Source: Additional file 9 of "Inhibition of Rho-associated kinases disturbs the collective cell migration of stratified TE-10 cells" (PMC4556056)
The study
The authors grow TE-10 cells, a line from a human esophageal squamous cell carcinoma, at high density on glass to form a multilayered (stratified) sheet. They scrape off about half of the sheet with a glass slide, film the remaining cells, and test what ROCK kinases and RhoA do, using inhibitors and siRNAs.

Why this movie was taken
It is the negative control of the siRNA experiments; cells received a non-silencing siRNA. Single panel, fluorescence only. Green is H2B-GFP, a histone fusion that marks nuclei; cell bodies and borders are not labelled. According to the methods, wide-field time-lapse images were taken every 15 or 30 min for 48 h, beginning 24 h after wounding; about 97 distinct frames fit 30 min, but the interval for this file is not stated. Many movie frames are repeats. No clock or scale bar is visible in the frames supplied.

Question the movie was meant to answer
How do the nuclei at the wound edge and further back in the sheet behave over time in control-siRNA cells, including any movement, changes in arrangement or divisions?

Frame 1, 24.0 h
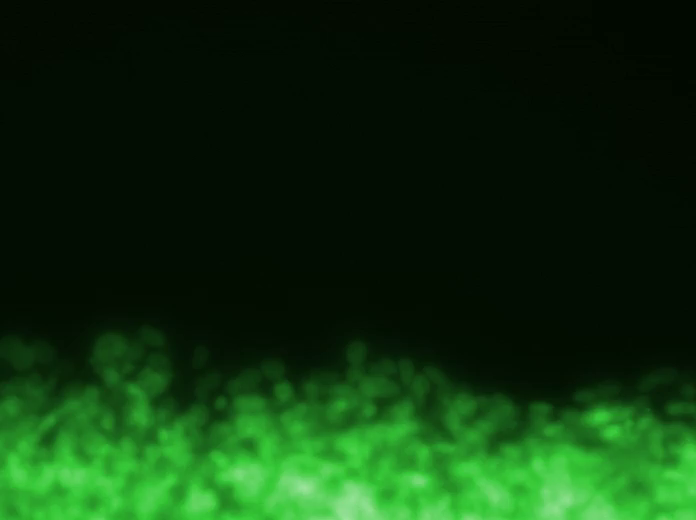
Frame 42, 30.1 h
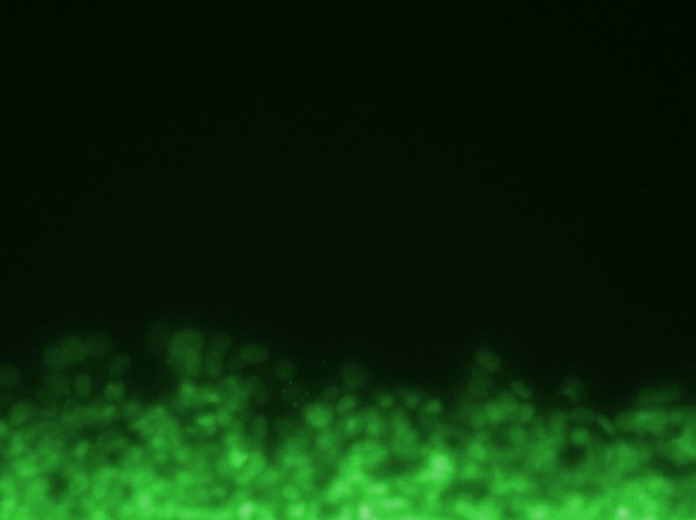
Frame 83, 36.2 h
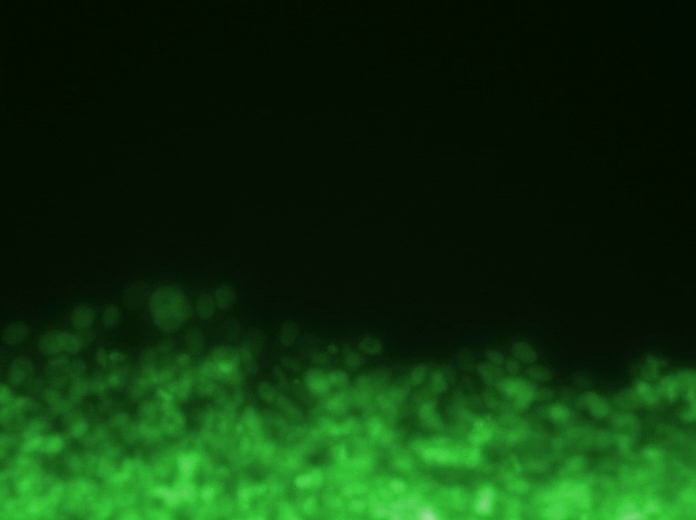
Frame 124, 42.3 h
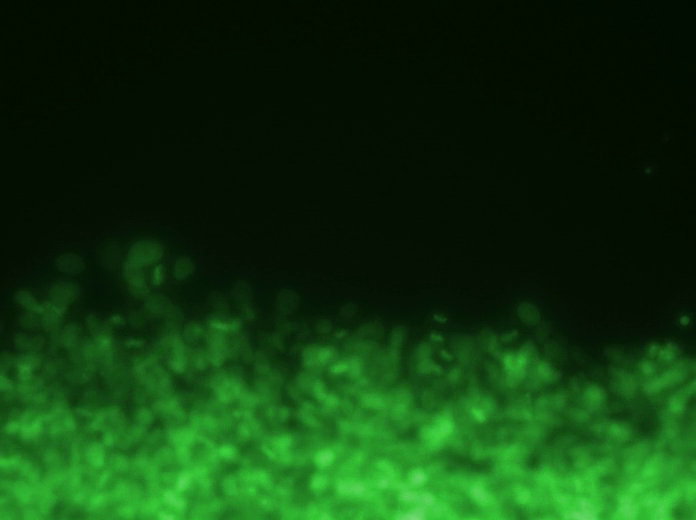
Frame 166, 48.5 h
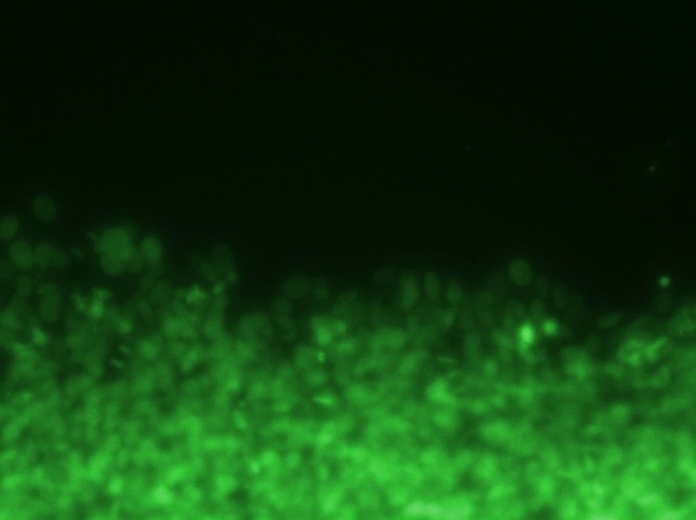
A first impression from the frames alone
Two leaders diverge along the edge and stretch the margin between them before the middle becomes active. Seen: from 30 to 48 h the large leader travels sideways as well as outward, while the persistent far-end nucleus drifts the opposite way. By my rough reading of the sheets, their separation grows by about a third. The lagging middle stretch then shows neighbouring mitoses at 41-43 h and produces the boldest leader at about 50 h. Known: stretch can promote division in other epithelia. Inference: divergent crawling may place the middle margin under lateral tension, which could trigger divisions and later leader formation there. Timing alone does not prove this.

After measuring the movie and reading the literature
Two wound-edge groups part; no link to division
In one movie, two groups of cells at the edge of a wounded cancer-cell sheet drift apart sideways and stretch part of the margin between them, but across 26 dividing cells there was no sign that division prefers recently stretched places, and force was never measured.

The tests that would establish tension or cause, namely force measurement, cutting and repeats of the sequence in several fields, could not be run here. The strain test that could be run came out null. What follows concerns one field.

The pulling apart is real. The two named nuclei, 1 pair in 1 field, were 302 px apart at 30.1 h and 412 px at 48.4 h. Both were tracked within the same frames, so drift cannot explain it, and phase images of the same field agree. By eye it was under way before 30 h, and the far nucleus turned back after about 40 h. None of 3 other fields showed it to this degree.

The stretch is uneven. Much of the opening lies just right of the large leader, in both channels. Further right, where a front mitosis at 41.7 h and a leader at 49.8 h appeared, nuclei show widening to about 39 h and then narrowing. Phase flow confirms the widening but not the narrowing, so I no longer rely on the leader having emerged under relaxation.

Does stretch explain division? Mitotic figures were present in the middle at 28, 32, 35 and 39.7 h, before the supposed awakening. Across 26 mitoses, preceding lateral strain was average for the edge at the same time and depth (mean rank 0.49, p=0.89). Stretches injected into the same movie were recovered at close to their true mean size, so a large preference should have been visible; a weak one could be missed.

Several measurements lean the other way. The three clustered mitoses ranked 0.72, 0.44 and 0.94 for prior strain, and 8 catalogued mitoses fell between the leaders against 0 outside at 42.1-48.5 h. That window was chosen afterwards and the outside count is incomplete. Nuclear orientation is mixed.

The one new leader appears, by eye, to come from behind the front row; automatic tracking could not settle its parentage.

My best account is outward crawling of two groups separated by a notch, with ordinary cycling behind; this mechanism is inferred. The paper reports mitosis across the wounded area including the edge, counts divisions without location and measures only forward advance. Nearest known work describes leader territories and follower-driven leader emergence in monolayers. What remains new is a sideways divergence in one stratified field, of modest interest.

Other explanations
1) Lateral stretch triggers the middle divisions and then the leader: about 15%. For: the right-middle interval widened ~34% by 39.2 h before the 41-43 h mitoses; the three cluster mitoses ranked 0.72, 0.44 and 0.94 for 12-frame strain; catalogued mitoses between leaders rose to 8 against 0 outside at 42.1-48.5 h, from 6 against 13 before; two of those 8 (42.2 h x 218, 46.7 h x 256) lie in or near the opening notch, ranks 0.72 and 0.66; phase shows no narrowing before the leader. Against: null over all 26; the zero outside is incomplete, as plate-like objects lie there in the strips; window post hoc; no catalogued mitosis at the notch at 30-42 h; middle mitoses from 28 h.
2) Followers from the dense rear select or push the leader (mechanism of PMC6110746): about 15%. Fits a leader from behind the front row; untested.
3) Drift, repeated frames or focus: under 5% for the separation.

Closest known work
Nearest opened: PMC6110746 (passages): in MDCK/HaCaT monolayers followers pull future leaders, each leader's territory is limited by force transmission, and new leaders form beyond it. Same: spaced leaders with a later one. Differs: measured stresses, monolayers; the passages read do not report diverging leaders stretching a margin before mitosis. Left as new: only the sideways divergence measured in one stratified TE-10 field. Source PMC4556056 (opened): already reports leading-edge mitosis. Abstracts only: PMC12571905 (stretch promotes division via Piezo1), PMC11023636 (PIEZO1 and keratinocyte leaders), PMC3167843 (sheet tension at a free edge).

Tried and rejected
First flow run returned nothing; rerun lighter. An earlier reading, that the leader arose during local narrowing, rested on nuclei and fluorescence flow and was withdrawn as a main argument when phase flow disagreed. Nuclear orientation is mixed: over x 380-480, perpendicular to the edge at 30-50 h (Q -0.25 to -0.39, 28-42 nucleus detections per window), but parallel before (+0.31, n=20) and after (+0.48, n=16), so it is weak evidence. The foremost 41.7 h mitosis separated outward; one event proves little. Front-nucleus density was too variable to show thinning or infilling. Mitoses were classified by eye, not blind, with some doubtful entries; deep bright tissue hides others. Inside/outside counts are incomplete.

